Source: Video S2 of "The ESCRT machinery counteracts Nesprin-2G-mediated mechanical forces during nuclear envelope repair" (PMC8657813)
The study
The authors film human HT1080 cells whose nuclear envelope ruptures transiently during interphase, and test what BROX, a Bro1-domain protein that binds ESCRT-III, does there.

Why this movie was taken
To follow GFP-tagged BROX (green; siRNA-resistant, with a flexible linker) in living cells. The clips appear to run one after another. The first is labelled mCherry-BAF with wild-type BROX, in a cell outside a channel; BAF (red) is a chromatin-associated protein used to mark rupture sites. The last is labelled mCherry-NLS with BROX C408S, mutated at its farnesylation site, in a microchannel; constrictions are 4 µm wide. mCherry-NLS (red) is normally nuclear and leaks into the cytoplasm on rupture. Blue should be Hoechst-stained DNA. A wild-type channel clip probably lies between, but this is not certain, nor is whether endogenous BROX was depleted. Spinning-disk confocal; the methods give one image every 5 min. No clock is visible in the frames seen. Scale bar 10 µm.

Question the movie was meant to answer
Where is BROX before, during and after a nuclear rupture, and does the C408S mutation make a difference?

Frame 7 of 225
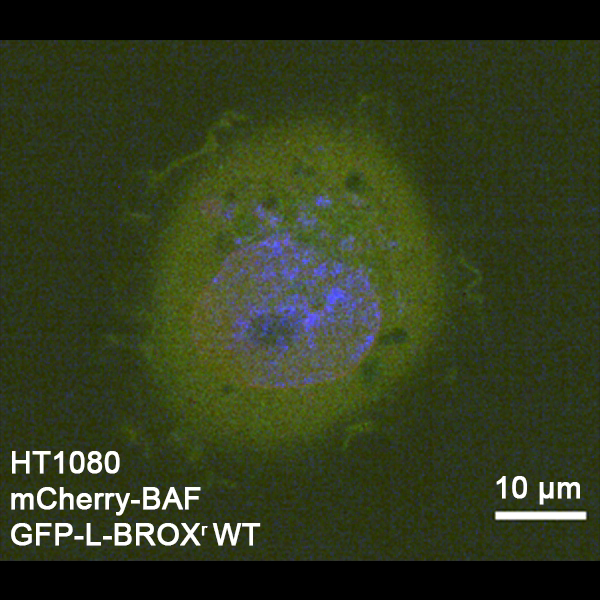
The nucleus of this HT1080 fibrosarcoma cell appears sealed, with its repair machinery on standby. The nuclear envelope, two membranes backed by a lamina, keeps chromatin apart from cytoplasm. When it tears in interphase, earlier work shows, cytosolic BAF binds the exposed DNA within minutes and gathers LEM-domain proteins and membrane, while ESCRT-III helps close the hole. BROX can bind ESCRT-III, and its farnesyl lipid could help hold it on membranes, so the experiment asks whether BROX joins a rupture site and whether losing that lipid prevents it.

For now, wild-type BROX is spread through the cytoplasm and weaker over the nucleus, with no bright focus on the envelope. BAF is also largely diffuse in the cytoplasm and nucleus, plus a thin rim along the nuclear edge, where it normally links chromatin to inner-membrane proteins. Neither protein marks a breach, although a tear outside this optical section would be missed. Hoechst outlines patchy chromatin around a dark region, probably a nucleolus. Its puncta beside the nucleus could be dye in lysosomes or mitochondrial DNA, so they are not evidence of leaked chromatin. The cell's thin peripheral processes, probably retraction fibres or filopodia, suggest it is attached rather than confined.

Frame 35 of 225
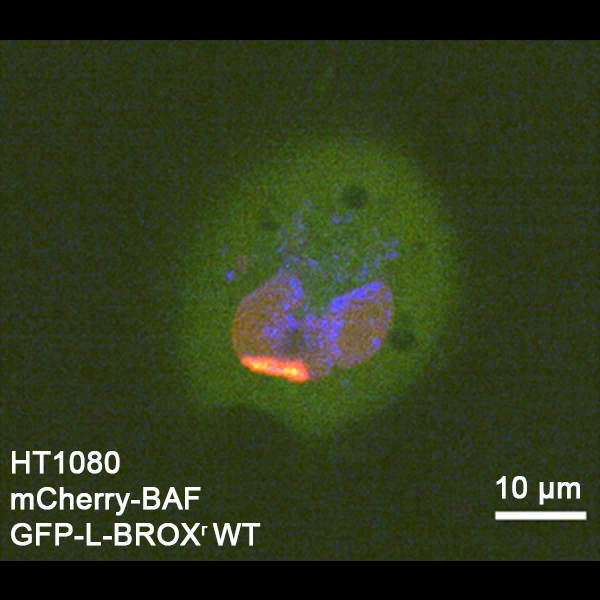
The nuclear envelope has ruptured and the repair response has begun: BAF and wild-type BROX, both diffuse before, now share a plaque about 9 µm long on one nuclear edge. They were already together when the plaque first appeared, so these frames cannot show which arrived first. BAF probably bound exposed chromatin and, through LEM-domain proteins and ESCRT-III, helped bring in BROX; BAF is known to gather such repair factors at ruptures (PMC8909658).

Both BAF pools seem to feed the plaque. The nucleoplasm away from it lost BAF as soon as the plaque formed, and the cytoplasm dimmed over the next 20-30 minutes at the stated imaging rate, which suggests that cytosolic BAF entered through the breach and was captured on DNA. BAF then spread through the nucleoplasm and along the rim, and the nucleoplasm now holds more than at the start, while the cytoplasm has regained about half of its loss. The plaque has since narrowed, and BROX is fading relative to BAF, as if BROX is leaving sooner. That fits progressing repair, but without a leakage reporter, closure is unproven.

The nucleus also shrank in this section by roughly a quarter and folded into two lobes around a cleft of cytoplasm. It may have lost volume through the hole or been squeezed by the cytoskeleton.

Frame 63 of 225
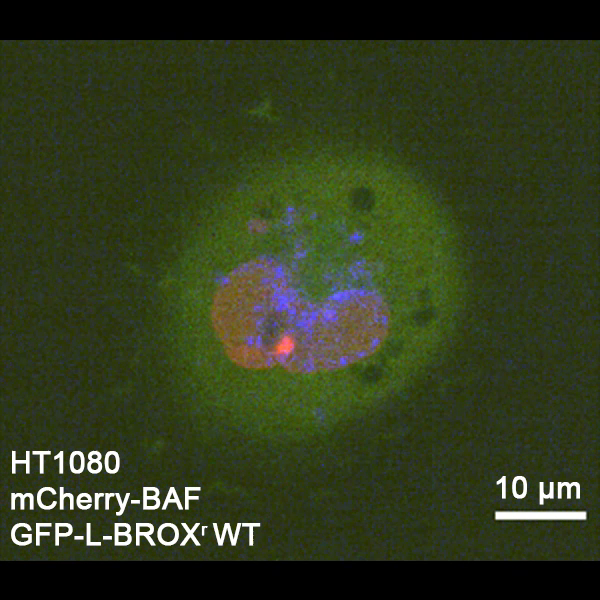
BROX has left the rupture site while BAF stays, so the scar has outlived the step that needed BROX. The BROX signal in the plaque faded early in this interval, when BAF still covered almost its full length, which supports the earlier impression that BROX leaves first. BROX now looks diffuse in the cytoplasm again. ESCRT-III is likewise known to act briefly at ruptures, whereas BAF can linger on chromatin, so the membrane has probably closed, though nothing here reports leakage.

BAF then retracted toward one end of the plaque and condensed into a compact focus at the base of a notch in the nuclear edge. Beside it, the stretch that carried the plaque now bulges as a smooth, Hoechst-poor, BAF-containing lobe, perhaps because the lamina there is still weak. Plaque contraction or chromatin pulling inward could explain the notch; tilting out of the section could contribute.

The nucleus has also partly refilled and its cytoplasmic cleft is shallower, consistent with a resealed envelope regaining volume. BAF remains high inside, presumably retained on DNA.

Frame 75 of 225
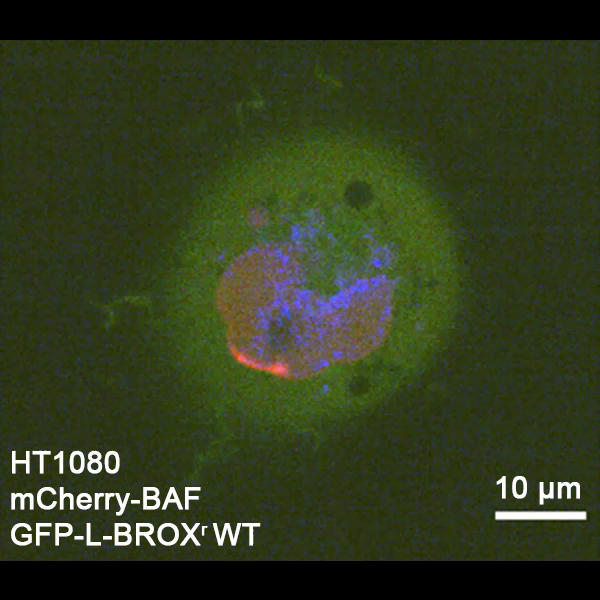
The old rupture scar has come back to the nuclear surface, apparently without a new call for BROX. The compact BAF focus first dimmed and moved outward as the notch around it flattened. BAF then brightened gradually along the rim of the neighbouring bulge, until a thin line several micrometres long ran outward from the focus, which is still its bright end. BROX stays diffuse in the cytoplasm with no matching line, and the nucleus has not collapsed as it did at the first tear. Both argue against a large second rupture.

The scar has most likely unfolded or rotated back into the optical section as the nucleus regained its shape and the bulge merged with the main body. The earlier contraction to a focus was therefore probably partly folding or tilt, not only true condensation. Fresh BAF binding along the healed, perhaps lamina-poor stretch is also possible, as is a small reopening too brief or weak to show BROX. Without a leakage reporter, these frames cannot decide.

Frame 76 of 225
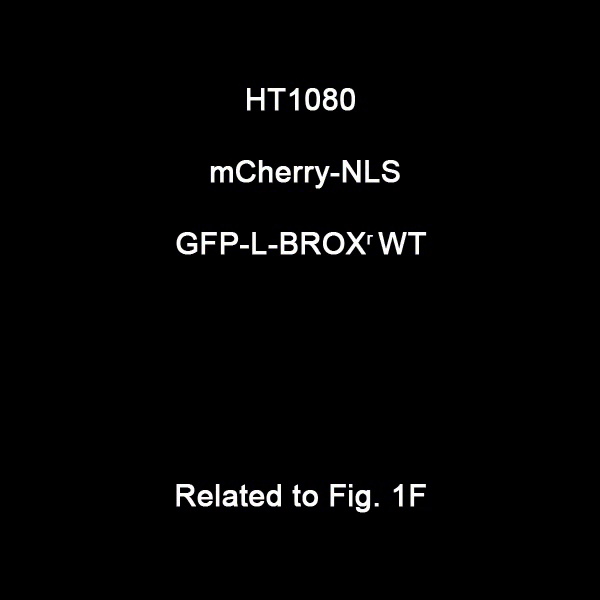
The first cell's record ends here with its envelope unresolved: BAF still marks the old rupture along the nuclear rim, BROX is diffuse in the cytoplasm, and nothing has shown directly whether the hole closed. This title card shows no cells, so the system cannot be said to have changed.

The card confirms that a second wild-type BROX clip follows, now with mCherry-NLS in place of BAF. That supplies the missing leakage reporter. Importins normally concentrate an NLS protein in the nucleus. A tear lets it spill into the cytoplasm, and its return requires both a largely sealed envelope and working import, so recovery will probably lag behind closure. If BROX acts in repair, it should gather at the envelope around the time of leakage and fade as the nucleus refills. Without BAF, the breach itself will have to be inferred. The card does not say whether this cell is in a channel.

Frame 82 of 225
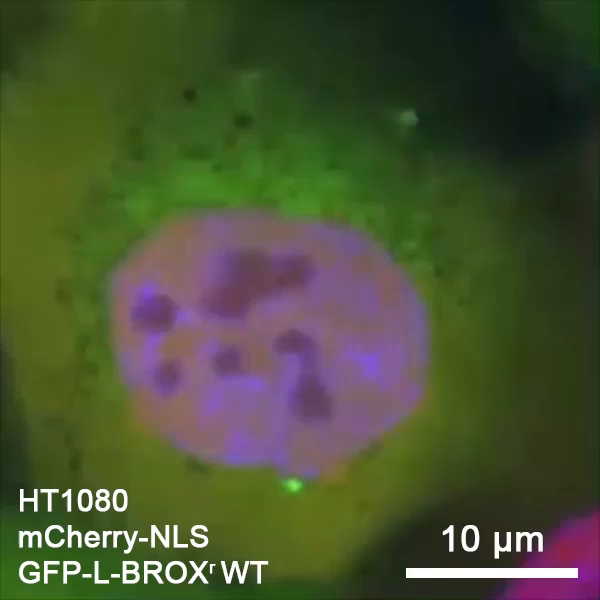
This second HT1080 cell appears to be caught with its nuclear envelope already breached or recently breached: the cytoplasm contains substantial mCherry-NLS, and the nucleus is only modestly enriched, while the neighbouring nucleus at the field's edge is much richer in it. A tear would let the reporter spill out faster than importins could return it. Because no intact state of this cell has been shown, high expression or weak import remains possible.

Wild-type BROX forms one compact focus just outside the Hoechst-stained chromatin, beside a small bulge with an NLS-containing fringe. This is probably the rupture site, perhaps a hernia where the lamina gave way, and it fits BROX working at the hole while leakage persists or import is still recovering. The focus is much smaller than the first cell's plaque and the nucleus remains rounded, suggesting a smaller tear or a different stage of repair. A BROX-positive vesicle touching the envelope could look similar.

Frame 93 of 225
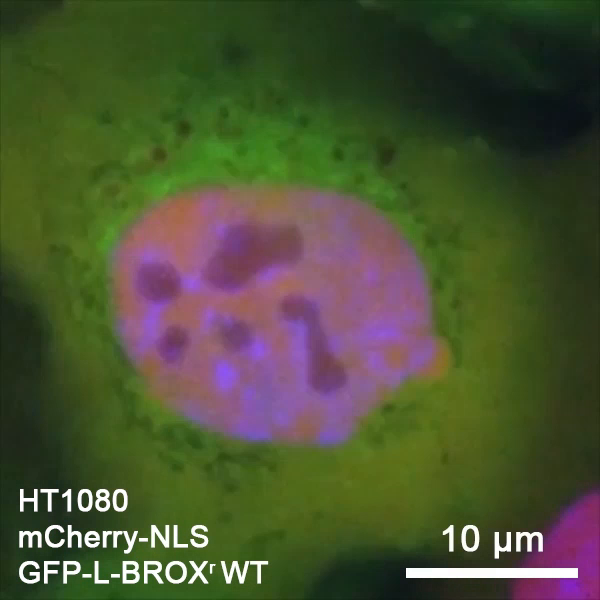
This cell's nuclear envelope is cycling through rupture and repair at two weak spots, with wild-type BROX visiting each. The first focus vanished as NLS rose in the nucleus, and by then a smooth, NLS-filled, Hoechst-poor bleb had swelled at a second point on the rim, probably membrane pushed out where the lamina is weak. That bleb then burst: the nucleus lost most of its NLS enrichment, and BROX puncta encircled a small chromatin hernia in its place. BROX had dispersed by the next image, about 5 min later at the stated rate, with NLS only partly restored, so BROX probably leaves around closure and import lags behind.

NLS climbed for about 25 min while another bleb grew near the first site, until it too collapsed, about 30 min after the previous leak. BROX puncta gathered where it had stood, then shrank to one compact focus as NLS began to return, much like the state in which this cell was first seen. Now that focus has gone, NLS has recovered substantially, and a new bleb stands at the hernia site. In other cells, DNA-poor blebs likewise often rupture (PMC12669966).

The neighbouring nucleus stayed NLS-rich throughout, so these losses are real leaks. They also make weak import or a chance BROX vesicle, raised earlier, unlikely. Whether BROX arrives before or after leakage begins is not resolved.

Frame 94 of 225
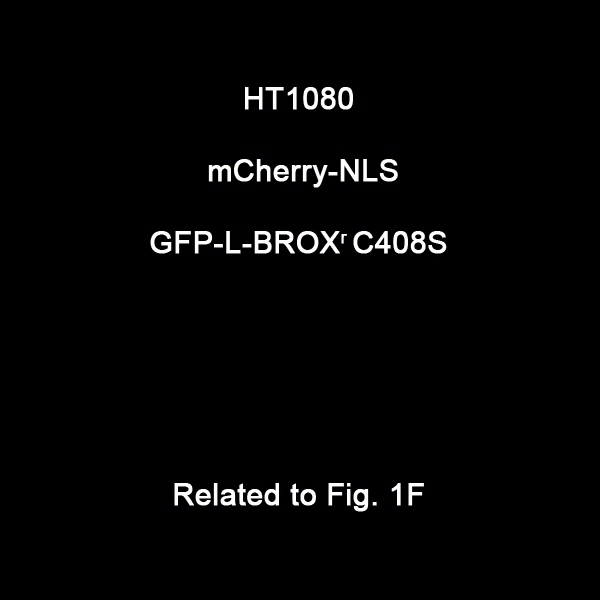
The second cell's record ends with its envelope probably closed but still weak: NLS has substantially recovered, BROX shows no focus, and a bleb remains at the hernia site. This title card shows no cells, so nothing further can be said about whether that bleb burst.

The next clip pairs the leakage reporter with BROX C408S. A serine at that position cannot carry the farnesyl lipid, so the mutant loses a membrane anchor but should keep its Bro1 domain, and with it, probably, its ability to bind ESCRT-III. If that binding is enough, C408S should still gather when NLS leaks. If the lipid is needed too, NLS should spill with no BROX focus. A missing focus will count only alongside a clear leak, and a breach outside the optical section or a visit shorter than the imaging interval could mimic it. Refilling could still occur through ESCRT-III or any remaining endogenous BROX; the card mentions neither depletion nor confinement.

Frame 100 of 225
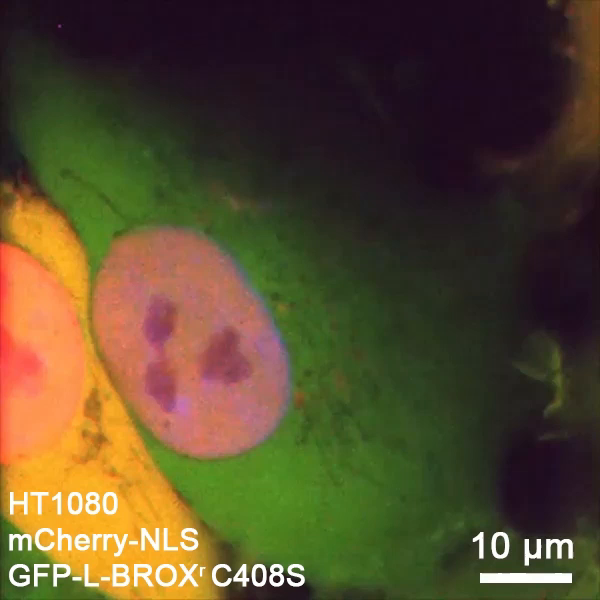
The C408S cell in the centre has an apparently sealed nuclear envelope. Importins keep mCherry-NLS concentrated in its smooth, oval nucleus, while the cytoplasm contains little, so this clip offers the intact baseline that the second cell lacked. Mutant BROX is diffuse in the cytoplasm, with some signal apparently in the nucleoplasm and less in the nucleoli, and has no focus or rim at the envelope. Because nothing is leaking, that absence does not yet test the mutation; wild-type BROX was also diffuse before rupture.

The neighbour is ambiguous. Its cytoplasm contains abundant NLS and its nucleus is only modestly enriched, yet the visible envelope has no BROX focus. It may have ruptured recently, or simply express more reporter than importins can clear, and part of its nucleus is out of view.

The central cell is broadly spread, with a nucleus over 20 µm long and no channel walls visible, so it is probably unconfined. Any coming tear would not need a 4 µm constriction.

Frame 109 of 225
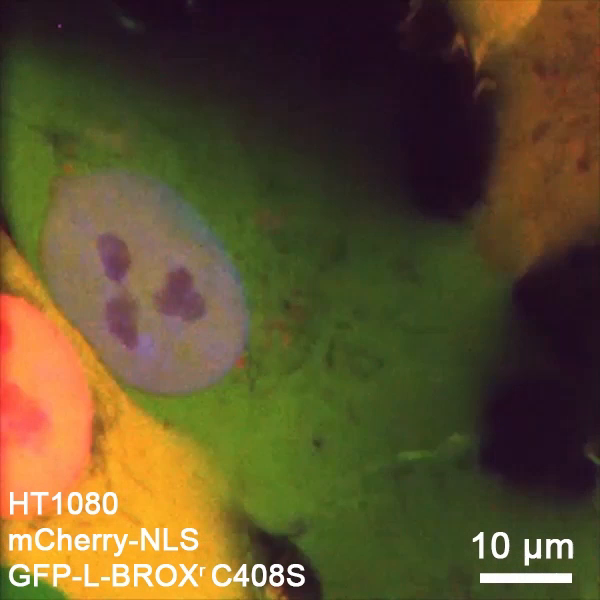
The C408S cell's nuclear envelope has torn and is already recovering, but mutant BROX has not gathered at it. One end of the smooth nucleus first pushed out a small NLS-filled tip, resembling the blebs that burst in the wild-type cell. By the next image the nucleus had lost much of its NLS reporter while the cytoplasm gained it, a clear leak, and the tip had become irregular. The nucleus also shrank slightly and its side dented beside the neighbour, as a loss of internal pressure would allow. The tip is therefore probably the rupture site, perhaps with a small chromatin hernia, although no BAF marks it.

NLS then rose slowly as the nucleus rounded out again, so the hole is probably largely closed and importins are refilling it. Throughout, C408S stayed diffuse, without the foci wild-type BROX formed during leaks. This supports a need for the farnesyl anchor, though a focus out of section or between images could be missed. Recovery may rely on ESCRT-III or endogenous BROX.

The neighbour's steady NLS distribution now favours high expression over recent rupture.

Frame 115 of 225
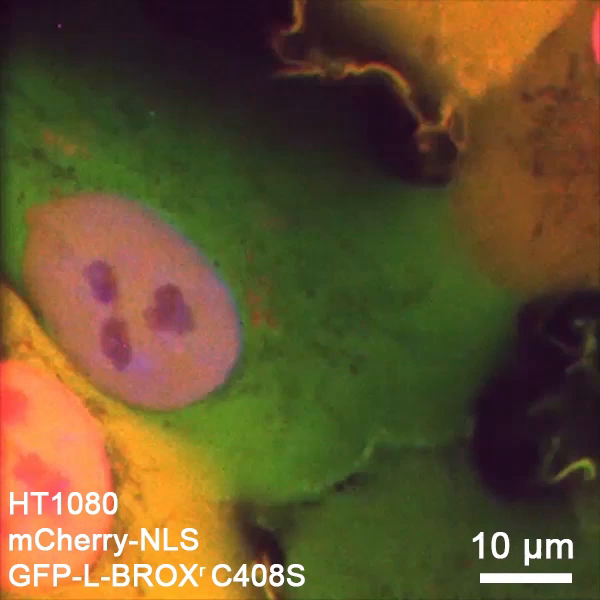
The C408S cell's nucleus is refilling through a largely sealed envelope, with no visible gathering of mutant BROX. mCherry-NLS rises frame by frame over about 30 minutes at the stated imaging rate, without a reversal, to near its pre-rupture level, while the surrounding cytoplasm falls back to its own. This gradual return is what importins would produce when pumping against little leakage, and it contrasts with the abrupt loss at rupture.

As NLS accumulates, the nucleus stays smooth and oval, and the tip that seemed to tear becomes blunt and NLS-filled again, with little Hoechst signal. This is probably a small membrane bleb over a lamina-poor patch at the old breach, resembling the blebs in the second cell. It suggests the envelope can hold pressure yet remains weak there.

C408S stays diffuse, with no focus even at this tip. Because wild-type BROX also disperses while NLS is still returning, its absence now adds little; the leak itself was the stronger test.

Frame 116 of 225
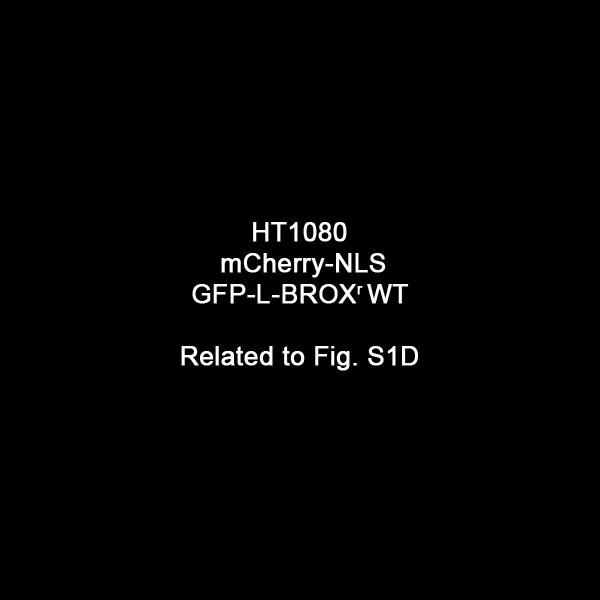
The C408S cell's record ends with its nucleus refilled with mCherry-NLS well above cytoplasmic levels, its envelope therefore probably sealed, and mutant BROX still diffuse. This title card shows no cells, so whether the NLS-containing tip later burst is unknown. One cell and one clear leak suggest that BROX needs its farnesyl anchor to accumulate at a breach, while the nucleus can still recover without visible mutant BROX there. Endogenous BROX, if present, could have contributed.

The next clip returns to wild-type BROX with the leakage reporter. The background places a C408S cell in a microchannel at the end, so this may be its confined wild-type partner, although the card does not say so. In other migrating cells, squeezing through a narrow gap raises nuclear pressure and tears the envelope, often at the leading tip where the lamina is thin. If BROX responds to the hole itself, it should gather there when NLS spills, whatever force caused the tear.

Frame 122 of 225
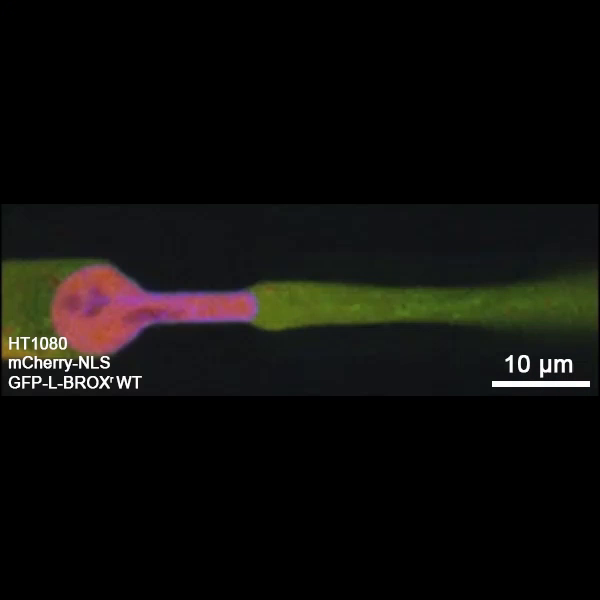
This wild-type HT1080 cell is threading its nucleus through a constriction, and the envelope appears to be holding despite the strain. The nucleus is drawn into a rounded body about 9 µm across and a neck 3–4 µm wide and over 10 µm long, close to the stated 4 µm gap, which confirms the suspected confinement. A dark, NLS-poor structure at the neck's entrance, probably a nucleolus, is stretched along its axis, so the squeeze deforms the interior too. Actomyosin pulling from the front or pushing from behind probably supplies the force.

mCherry-NLS remains concentrated throughout the nucleus, including its blunt tip, and BROX is diffuse in the cytoplasm with no focus there. BROX therefore does not appear to respond to nuclear deformation alone. Some NLS may be present in the cytoplasm, so a small or earlier leak cannot be excluded. The tip, now at the exit into wider cytoplasm, is a likely place to tear, because the supporting walls end there.

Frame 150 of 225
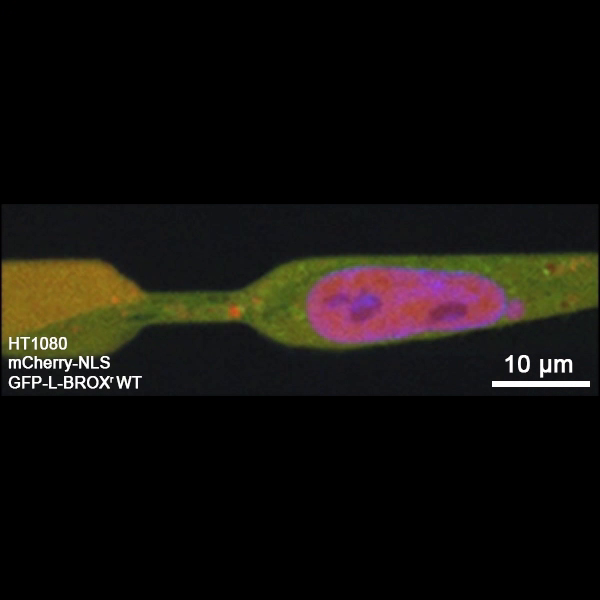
The squeezed envelope tore at its leading tip, recruited wild-type BROX, leaked again during the final passage with a second BROX visit, and has now largely resealed. For about an hour at the stated imaging rate, the intact nucleus crept forward about 4 µm as its tip swelled at the constriction's exit. It then lost most of its NLS reporter to the cytoplasm within one interval, and BROX puncta encircled a small hernia at that tip, confirming the predicted weak point. The early intact phase and this ring support BROX responding to the hole rather than to deformation.

BROX stayed for about 10-15 min and then dispersed while the nucleus was still NLS-poor and in the neck. The hernia refilled with NLS, emptied and refilled, and as the rear was being pulled through, BROX ringed it once more for a single image, so the healed tip probably reopened. With the nucleus clear of the neck, NLS climbed steadily over about 35 min as the cytoplasm cleared, which fits importins refilling a closed nucleus. The hernia persists as a small knob containing Hoechst and NLS.

The nucleus cleared the neck only after rupturing. Its overall outline did not shrink at the tear, and the rear emptied as the front filled, so stronger pulling or a softer nucleus is as likely as volume loss.

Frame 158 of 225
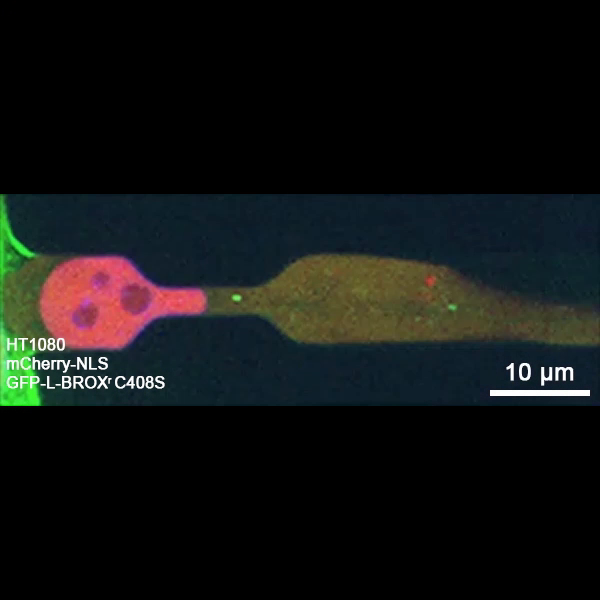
This confined C408S nucleus has just begun to enter its constriction, and the envelope appears intact, giving the mutant's baseline under squeeze. mCherry-NLS fills both the rounded body, about 10 µm across, and a blunt tongue under 3 µm wide that reaches roughly 5 µm into the gap. Three NLS-poor structures, probably nucleoli, remain round in the body. The largest sits at the entrance, so the deep interior is not yet visibly stretched like the wild-type cell's.

Mutant BROX is diffuse in the cytoplasm, with no focus on the tip. One bright punctum lies a few micrometres ahead and another farther forward. Both are clear of the envelope while NLS is retained, so they are probably vesicles or aggregates rather than repair sites. Some NLS in the forward cytoplasm leaves a small earlier leak possible.

The wild-type record ended before its knob's fate was shown. Here the leading tip is the place to watch for a tear.

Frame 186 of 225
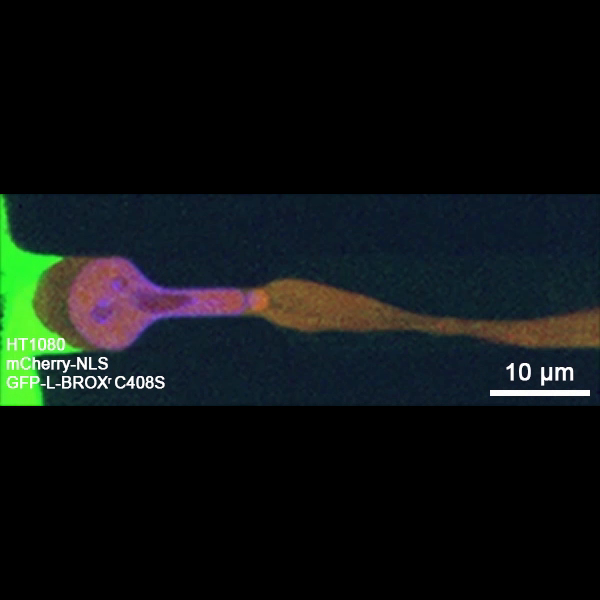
The C408S cell's envelope held through most of this squeeze, then tore, and mutant BROX is not concentrated at the leading tip. For roughly two hours at the stated imaging rate, the nucleus stayed rich in mCherry-NLS while its tongue entered further, was drawn back by about 3 µm, and advanced again, for little net gain. The large nucleolus tapered and rounded with it, suggesting fluctuating force. Within the last 15 minutes, the nucleus abruptly lost much of its NLS, the cytoplasm gained it, and the tip slid about 3 µm forward as that nucleolus stretched into the neck. The nuclear outline also shrank by about a sixth, so pressure release may have eased this advance, although stronger pulling could have caused both.

A Hoechst-containing bud appeared at the tip with the leak, and a Hoechst-poor, NLS-rich bleb now caps the chromatin near the constriction's exit. Its NLS enrichment suggests enclosing membrane, so it probably marks the weak patch, perhaps already resealing. Unlike the wild-type hernia, it has no BROX ring, though a brief visit could be missed and wild-type BROX also left while NLS was low. The forward puncta disappeared before the leak, which supports their being unrelated vesicles or aggregates.

